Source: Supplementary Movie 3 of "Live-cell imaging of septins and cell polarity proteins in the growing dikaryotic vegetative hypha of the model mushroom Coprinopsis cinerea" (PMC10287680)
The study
The authors tag septins (GTP-binding proteins that assemble into filaments), polarity proteins, F-actin and nuclear proteins, and film them in living hyphae whose cells carry two nuclei of different mating types. Such hyphae grow at the tip and can form clamp cells, septa and branches.

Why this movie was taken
It compares two septins in one apical cell. Dikaryon Dik#1 expresses EGFP-CcCdc11a (green) and mCherry-CcCdc3 (red) from randomly inserted vectors. Four stacked panels show the same field: bright field (BF), EGFP, mCherry and merge (overlap yellow). The hyphal tip points left. The paper reads large dark areas in the septin signal as nuclei. Yellow arrowheads mark one fixed position along the hypha in every panel; their meaning is not explained. Spinning-disk microscopy, liquid-grown hyphae. Frame interval not stated; the bar is unlabelled, probably 10 µm as in the matching figure.

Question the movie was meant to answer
Where are the two septins in the growing apical cell, do they share locations, and how do their distributions change over time as the cell changes shape?

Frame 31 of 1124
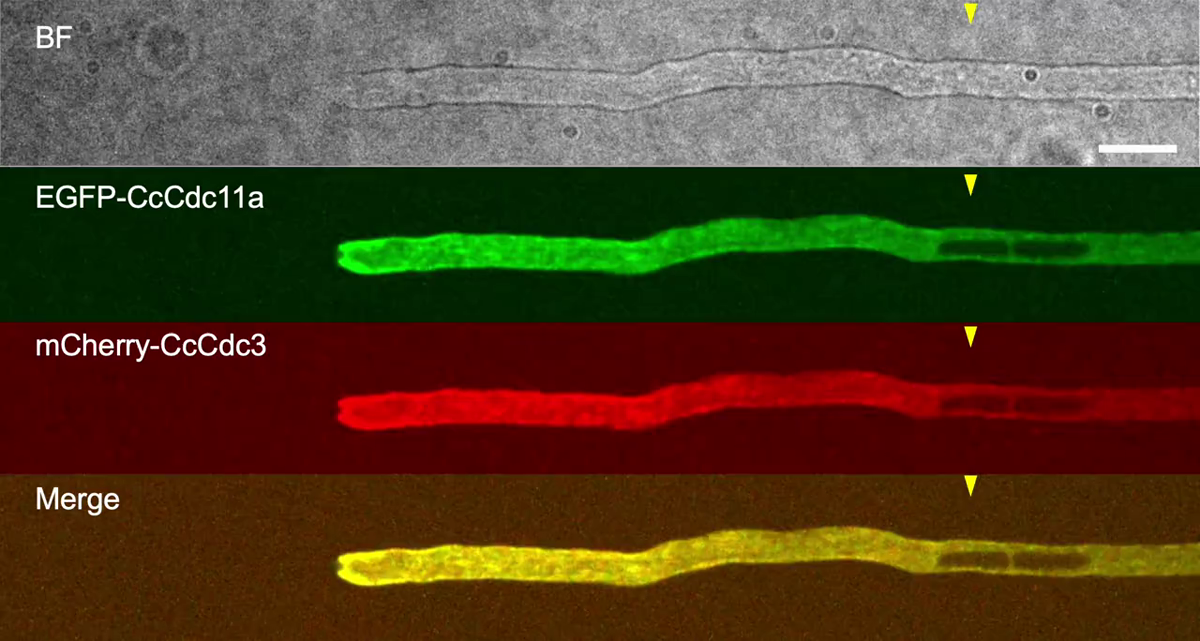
This is the apical cell of a dikaryotic *Coprinopsis* hypha, which carries two unfused nuclei of different mating types. Such a cell extends at its tip, where secretory vesicles deliver membrane and wall material, while the nuclei follow behind. Septins normally join into hetero-oligomers and filaments on the inner membrane face, and in other fungi they mark tips, septa and branch sites. Tagging CcCdc11a and CcCdc3 together asks whether the two share the same structures and rearrange together as the cell changes shape.

At present the cell is a slightly wavy, unbranched tube with no visible septum or clamp bulge. Both septins fill the cytoplasm with a mottled signal and concentrate along the cortex, most strongly around the tip. Their close overlap fits co-assembly, though diffuse subunits sharing the cytoplasm would also overlap. At the very apex the signal is notched between two bright shoulders, so septins probably flank a septin-poor site of growth. The dimmer core just behind it may be crowded with vesicles or organelles. Far back, beside the arrowhead, two elongated septin-excluding areas lie in tandem, separated by a thin strip of signal; these are probably the paired nuclei. One frame cannot yet show whether the tip is extending.

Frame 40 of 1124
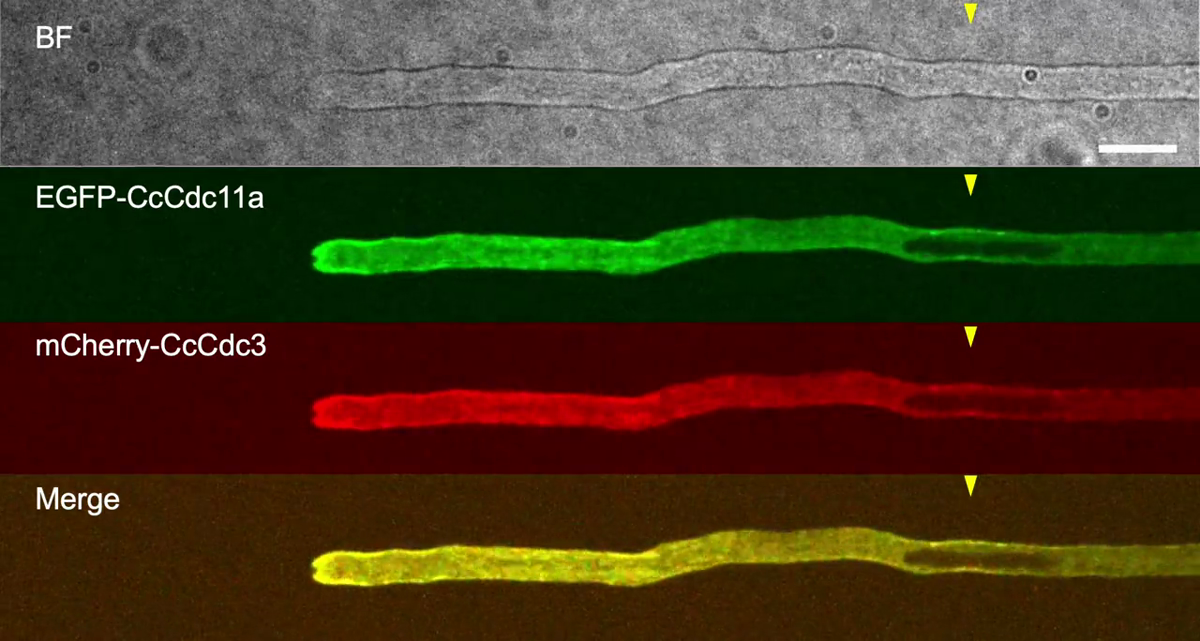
The apical cell is extending at its tip. The apex has advanced about 3 µm (if the bar is 10 µm) while the bends behind it have stayed in place, as expected if new wall is added only at the front. The two septins move forward with the apex and keep their bright shoulders and small central notch. The septin pattern is therefore rebuilt or carried along as new membrane is added, which supports the idea of a septin-poor growth site.

The presumed nuclei have also moved tipward, by a similar or slightly larger distance, so the pair is keeping pace with the tip. Because the surrounding tube is stationary, they are probably moved inside it by microtubule motors or cytoplasmic flow. The septin strip between them has faded, leaving one long septin-excluding area. The nuclei may have closed up or partly overlapped, though a small change in focus could do the same; fusion is not shown. CcCdc11a and CcCdc3 still match closely, and no clamp or septum is visible.

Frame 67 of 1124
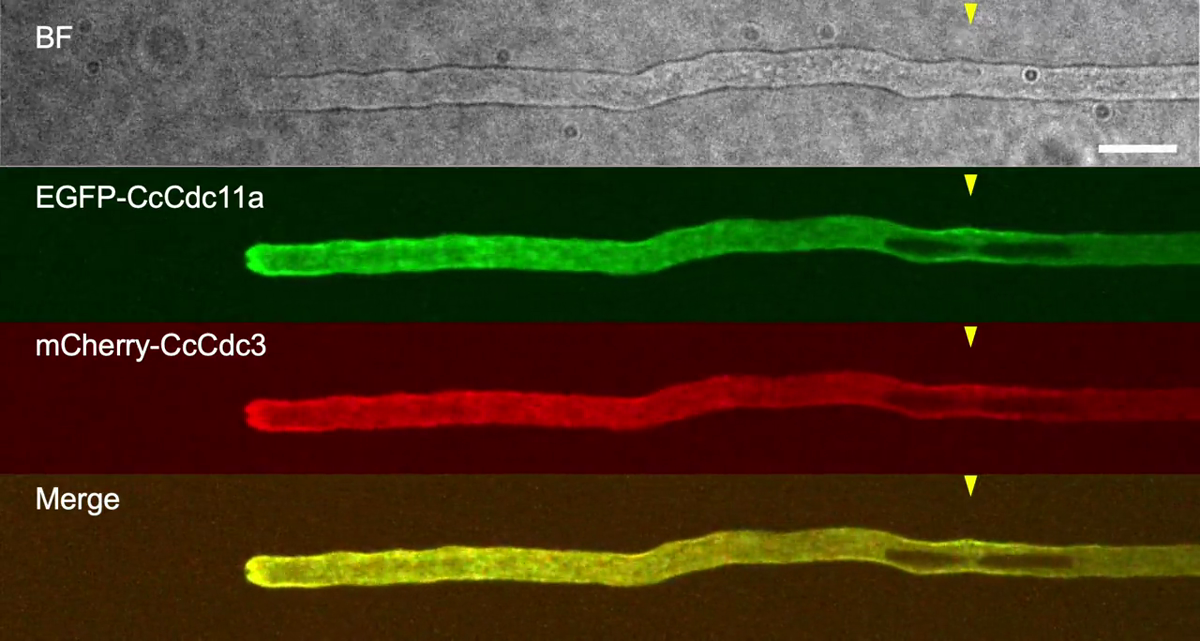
The tip keeps extending at a steady pace, adding about 9 µm of tube of nearly constant width (about 1.5 µm per minute), while the older bends stay fixed. CcCdc11a and CcCdc3 keep their paired apical shoulders around the small septin-poor notch throughout. The cell therefore maintains this septin pattern as the tip moves, perhaps by assembling septins at the front as they are released or left behind along the flanks.

The presumed nuclei no longer keep pace. The leading edge of the pair advances only about 2.5 µm, and its rear edge does not move forward, so the tip-to-nucleus distance grows. A septin-containing strip has reappeared between them near the arrowhead, supporting two separate nuclei rather than fusion. They have probably spread apart or stretched, pulled unequally by motors, though focus may affect their apparent ends. A bright cortical patch at the arrowhead is not yet evidence of a clamp, because no bulge is growing there.

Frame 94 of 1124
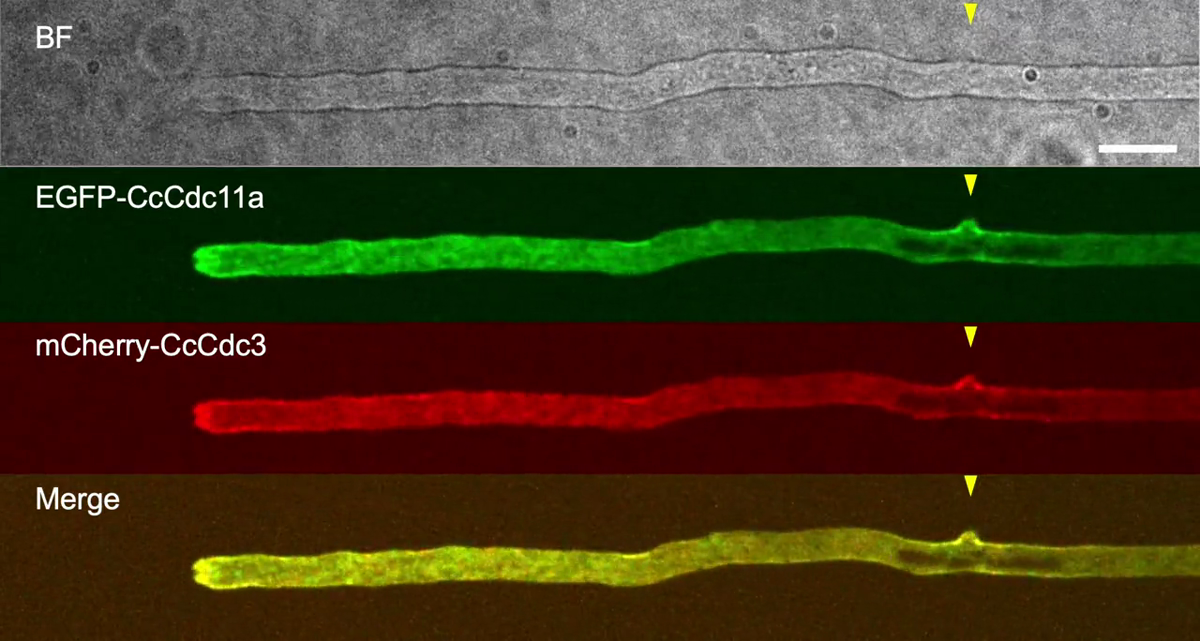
The cell has opened a second site of polarized growth far behind the tip, beside the presumed nuclei. The bright cortical patch noted earlier at the arrowhead strengthens first into a small spot, then swells outward into a short cone outlined by both septins. That order suggests septins help mark or organize the site before the wall yields, although these frames do not show that they are required. The arrowhead marks where the movie's makers place the clamp, and the position by the nuclear pair fits a clamp better than an ordinary branch. In dikaryons a clamp typically receives one nucleus at division, but no backward hook, nuclear entry or septum is visible yet.

The presumed nuclei have stopped advancing and straddle the bulge, and their septin-poor areas, above all the rear one, are now shorter and less sharply bounded. This could be an early sign of mitotic change, or just a shift in focus. Meanwhile the tip adds about 8 µm in 6 minutes, keeping its notched septin pattern, so the new outgrowth has not halted apical growth. CcCdc11a and CcCdc3 mark both sites together.

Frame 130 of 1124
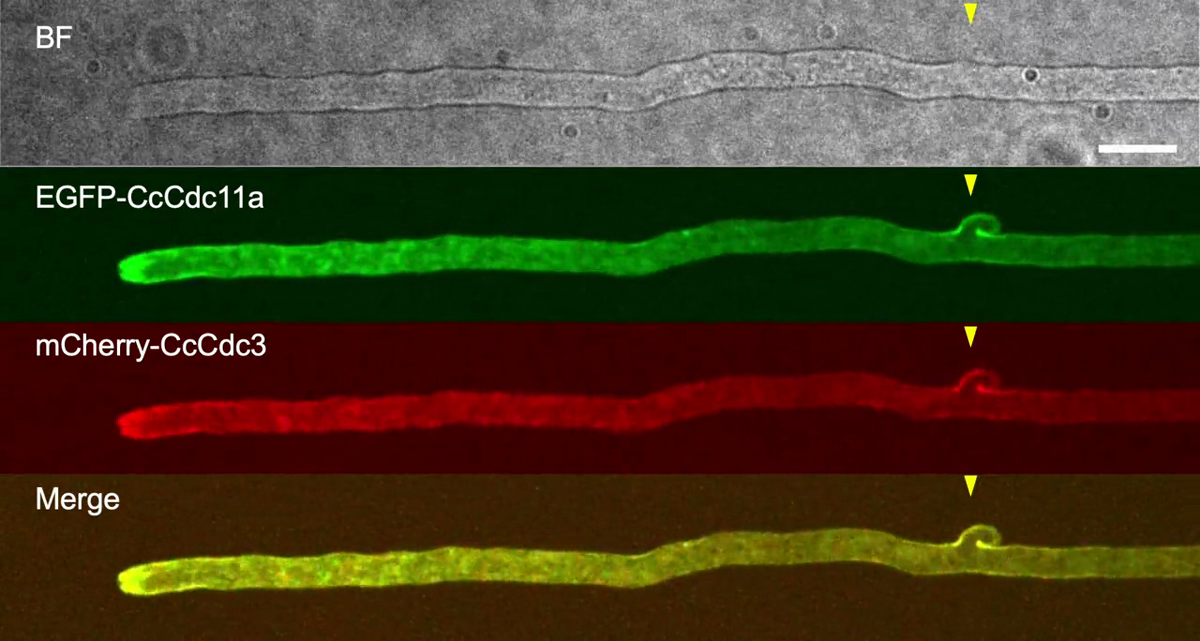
The outgrowth has become a clamp: its growth axis turns back, away from the hyphal tip, and the short cone lengthens into a hook curling toward the parent wall. CcCdc11a and CcCdc3 outline the hook together and are brightest along its inner curve, so septins may help stabilize the bend, though cause is not shown. The hook has not visibly fused with the hypha, and no septum has formed.

The presumed nuclei stay beside the clamp while it bends, the tipward area lasting longest, but by now both septin-poor areas have gone and septin signal fills the tube. The tipward one goes from sharp to absent in about 2 minutes. This strengthens the idea of mitotic entry: nuclei probably condense and their envelopes become permeable, as in other basidiomycetes (PMC6392335). Nuclei leaving the focal plane could look similar, and no chromosome separation or nuclear entry into the clamp is visible.

The tip adds about 8 µm, but at only about 1 µm per minute, roughly a third slower than at the start, so apical growth may slacken as the cell turns to division. Its notch has become shallower, and a longer septin-poor core lies behind the apex, perhaps vesicle- or organelle-rich.

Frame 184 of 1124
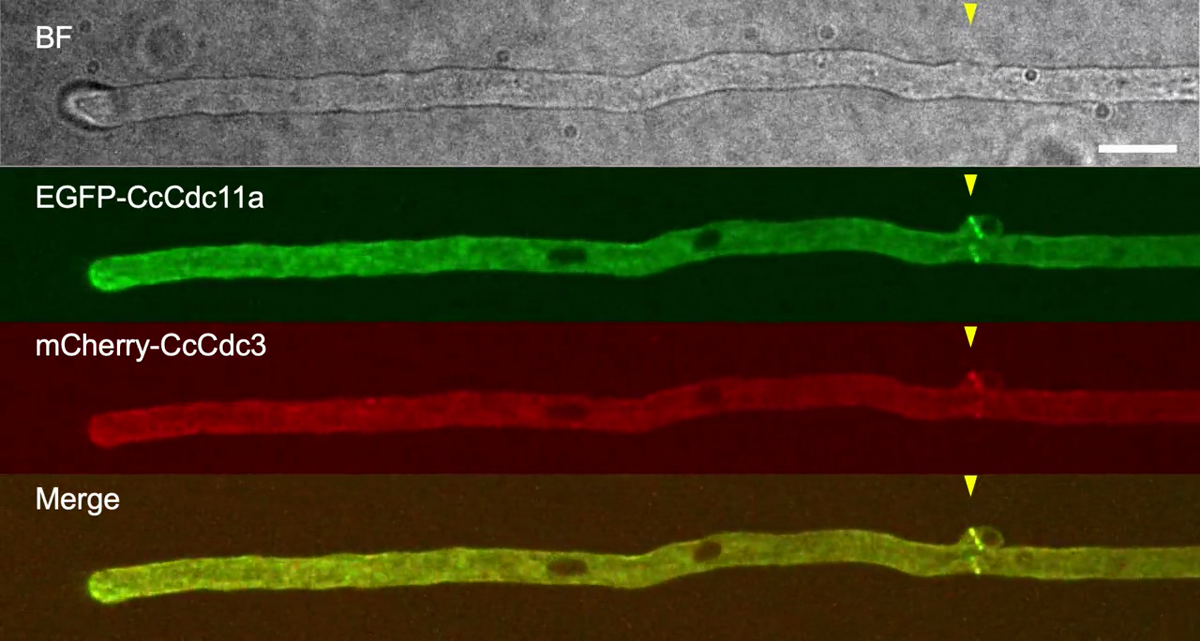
The cell has probably completed mitosis and is now partitioning the daughter nuclei. About 3 minutes after the septin-poor areas vanished, compact ones appear close to the clamp in four places: two on the tip side, one inside the clamp and one behind it that moves rearward. This is the layout expected after two nuclei divide together, and histone-labelled nuclei in another movie of this study separate the same way, although chromosomes are not labelled here. In about 7 minutes the leading tipward area runs some 43 µm and the follower about 29 µm, several times faster than the tip grows, so motors probably carry them.

Meanwhile CcCdc11a and CcCdc3 leave the hook's outline and concentrate together into spots at the clamp neck and both sides of the hypha below. The neck spots join into a band, and the hyphal spots lie nearly in line with it. These are probably septin rings marking the two septa; finished walls are not visible, and clamp fusion is not shown.

At the tip the notch closes and the septins form a continuous bright cap while the smooth apex is still in focus, and extension slows further. The apex then turns refractile and advances beyond its fluorescence, probably burrowing out of the focal plane, so the later dimming of the cap may not be biological.

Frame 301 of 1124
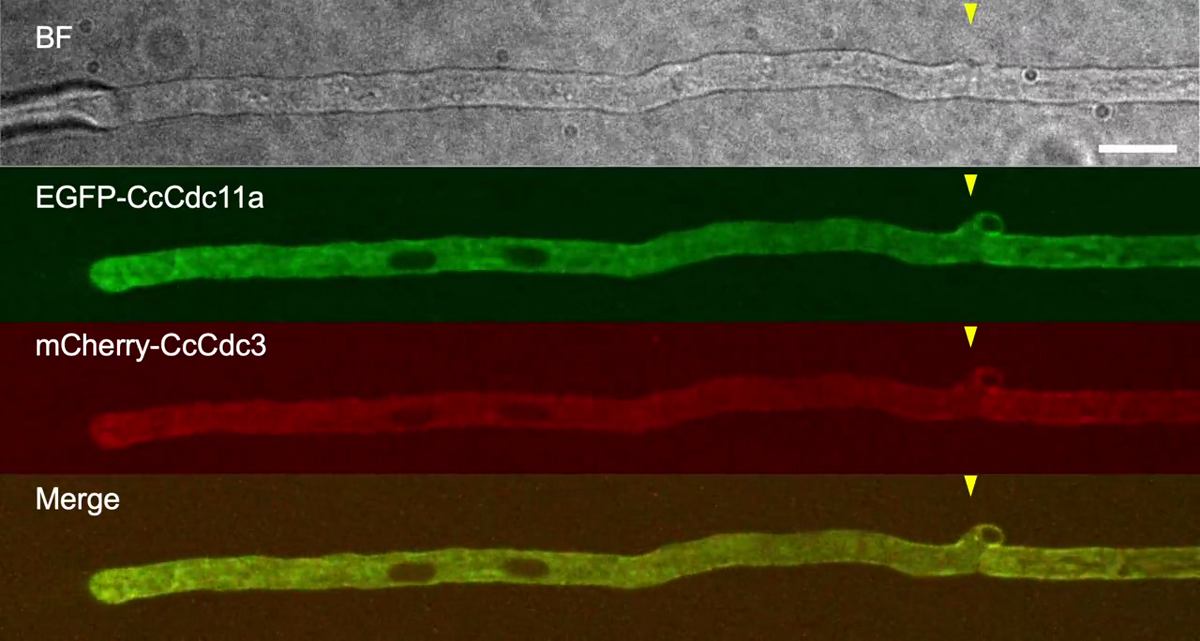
The cell has probably finished cytokinesis. The CcCdc11a and CcCdc3 bands at the clamp neck and across the hypha first complete and brighten. Then each shortens from its edges; the hyphal band shrinks to a central dot in about 11 minutes and disappears. This fits septin assemblies that close inward with the growing septum and are then dismantled. At the old hyphal band, septin signal now steps abruptly from a dimmer tip side to a brighter rear side, so the septum probably separates the two cytoplasms. The general CcCdc3 dimming probably includes bleaching.

As the bands form, a third septin bar appears where the clamp's tip presses on the cell behind the septum, and it outlasts both. It probably marks the future fusion site: in Neurospora, CDC-11 gathers around the pore when cells fuse (PMC3653863). The clamp keeps its septin outline around a septin-poor area, so its presumed nucleus has probably not been released, and no pore is visible.

The two tipward nuclei advance about 20 and 24 µm and lengthen, perhaps re-expanding after mitosis. The rear one pauses, then catches up, so each is probably pulled separately rather than carried by flow.

The tip grows out of view in bright field while the fluorescent end stays put: that end marks the focal plane, not the apex.

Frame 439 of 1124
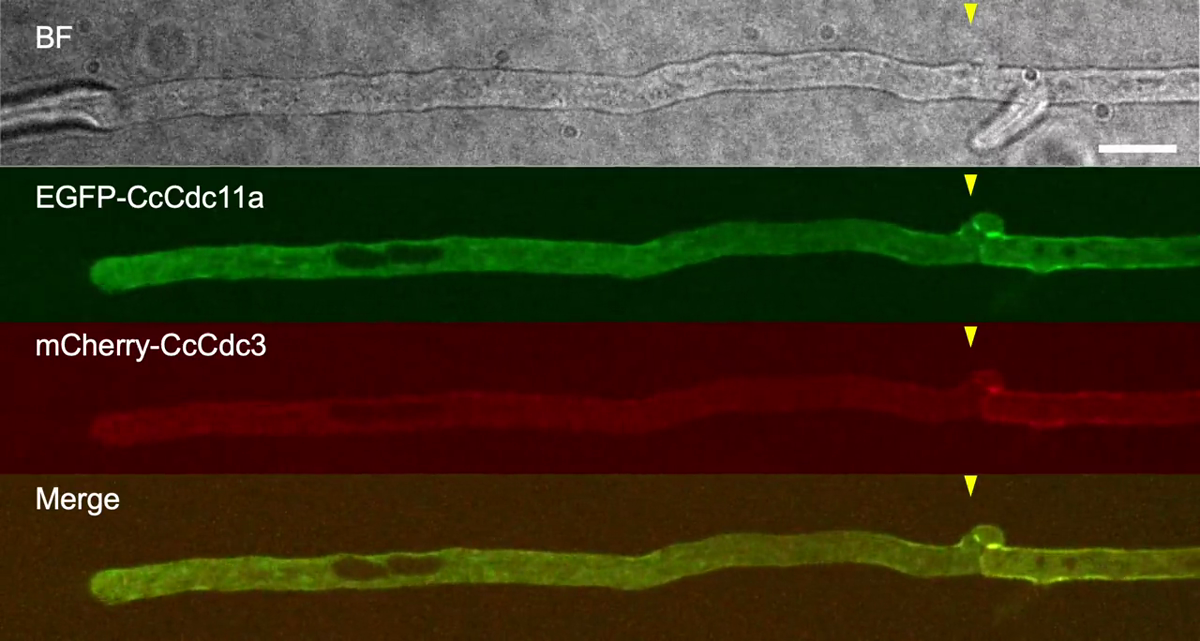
The cell behind the new septum has probably received the clamp nucleus and is starting a branch. The septin-poor area in the clamp shrinks toward the clamp's tip and empties over about 4 minutes, roughly 40 minutes after division, and septin signal fills the hook. As it empties, a compact septin-poor body appears about 14 µm behind the septum and moves rearward out of the field. It may be the released nucleus on its way to its partner, but I cannot follow it continuously from the clamp, and mobile vacuoles in this cell could look alike. Both septins stay in a bar between the clamp tip and the rear cell, probably the fusion site, and brighten there and at the clamp neck; the pore itself is not resolved.

Already before the clamp empties, CcCdc11a and CcCdc3 gather along the rear cell's cortex opposite it. A refractile outgrowth then lengthens from that place to roughly 10 µm in about 20 minutes, slanting tipward. It is probably a branch leaving the focal plane, so septins mark its base but its tip cannot be judged.

In the apical cell the rear nucleus travels about twice as far as the front one, closing the gap until the two nearly touch. They then advance as a pair, which supports separate pulling followed by pairing; a thin septin strip still argues against fusion.

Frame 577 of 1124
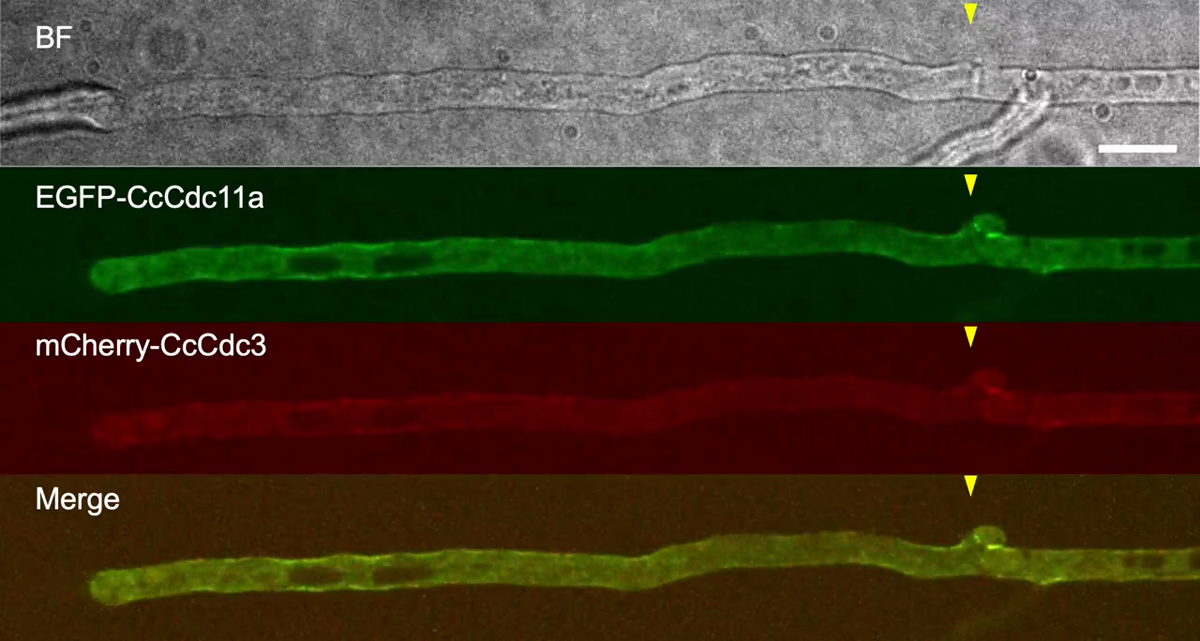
The branch from the rear cell is now a sustained growth site: it lengthens tipward, out of the field, adding at least 5 µm. CcCdc11a and CcCdc3 dim along the parent cell, but both stay concentrated at the branch base while the opposite cortex loses more, so septins probably keep marking the base after the branch has grown out. Only a diffuse streak of septin signal follows the branch itself, whose tip remains out of focus. Septins also persist at the clamp neck and in the bar between the clamp tip and the rear cell, and a cross-wall is now clearer in bright field near the arrowhead, supporting a completed septum.

In the apical cell the nuclei first advance together by about 5 µm, nearly touching. The front one then stalls while the rear one slides back roughly 2.5 µm, reopening a septin-filled gap. Reversal of one nucleus in a stationary tube argues for opposing motor forces rather than bulk flow, and separation argues against fusion. Pairing is therefore loose.

Small septin-poor areas deeper in the rear cell match rounded bodies in bright field, so they are probably vacuoles, although nuclei are possible.

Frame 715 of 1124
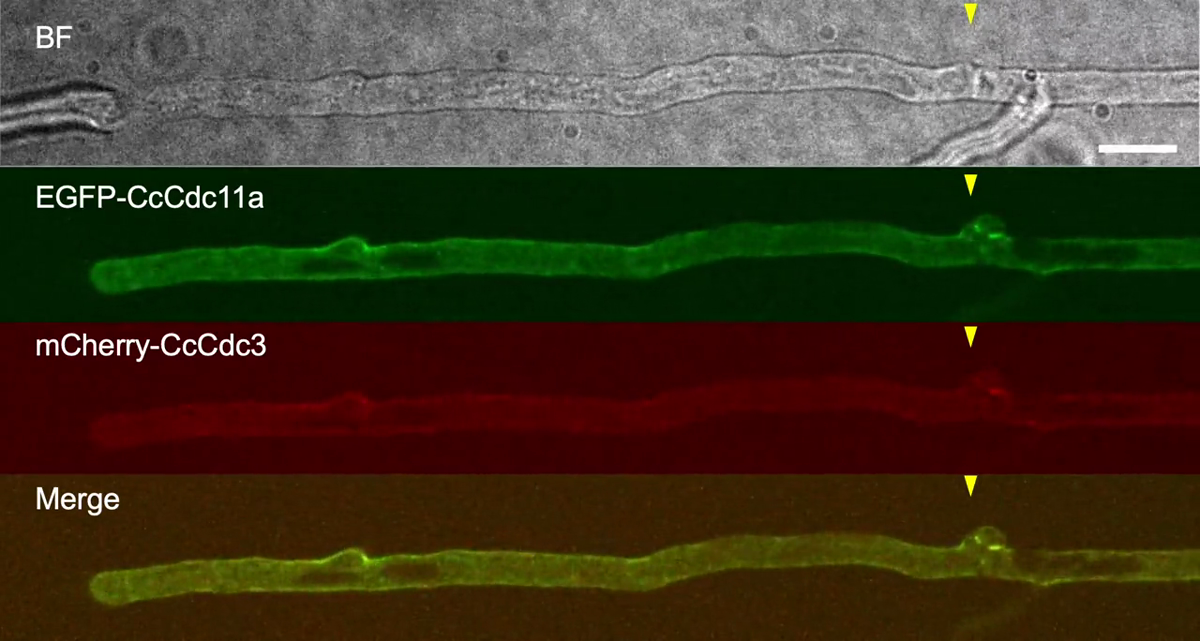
The apical cell is beginning another round of clamp formation, about 80 µm ahead of the first clamp and on the same side. CcCdc11a first gathers as a small cortical patch beside the presumed nuclei, and the wall then swells there into a low bulge about 1 µm high, also visible in bright field. CcCdc3 marks it more faintly. Repeating the earlier order strengthens the idea that septins help organize the site before outgrowth, though not that they are required. The nuclei drift back only about 1 µm and come to straddle the bulge, so nuclear position probably helps set the site. Their septin-poor areas are becoming shallower, so they may be sinking out of the focal plane; no hook or sudden nuclear loss is visible yet.

In the rear cell, septin-poor areas move tipward from deeper in the cell, and two now lie in tandem near the branch base, about 5 and 8.5 µm long. The earlier rounded bodies are no longer visible in bright field and these areas have no clear outline there, so they may be the cell's two nuclei approaching the branch, although merged vacuoles remain possible. Septins persist at the old clamp neck and at the contact between clamp tip and rear cell.

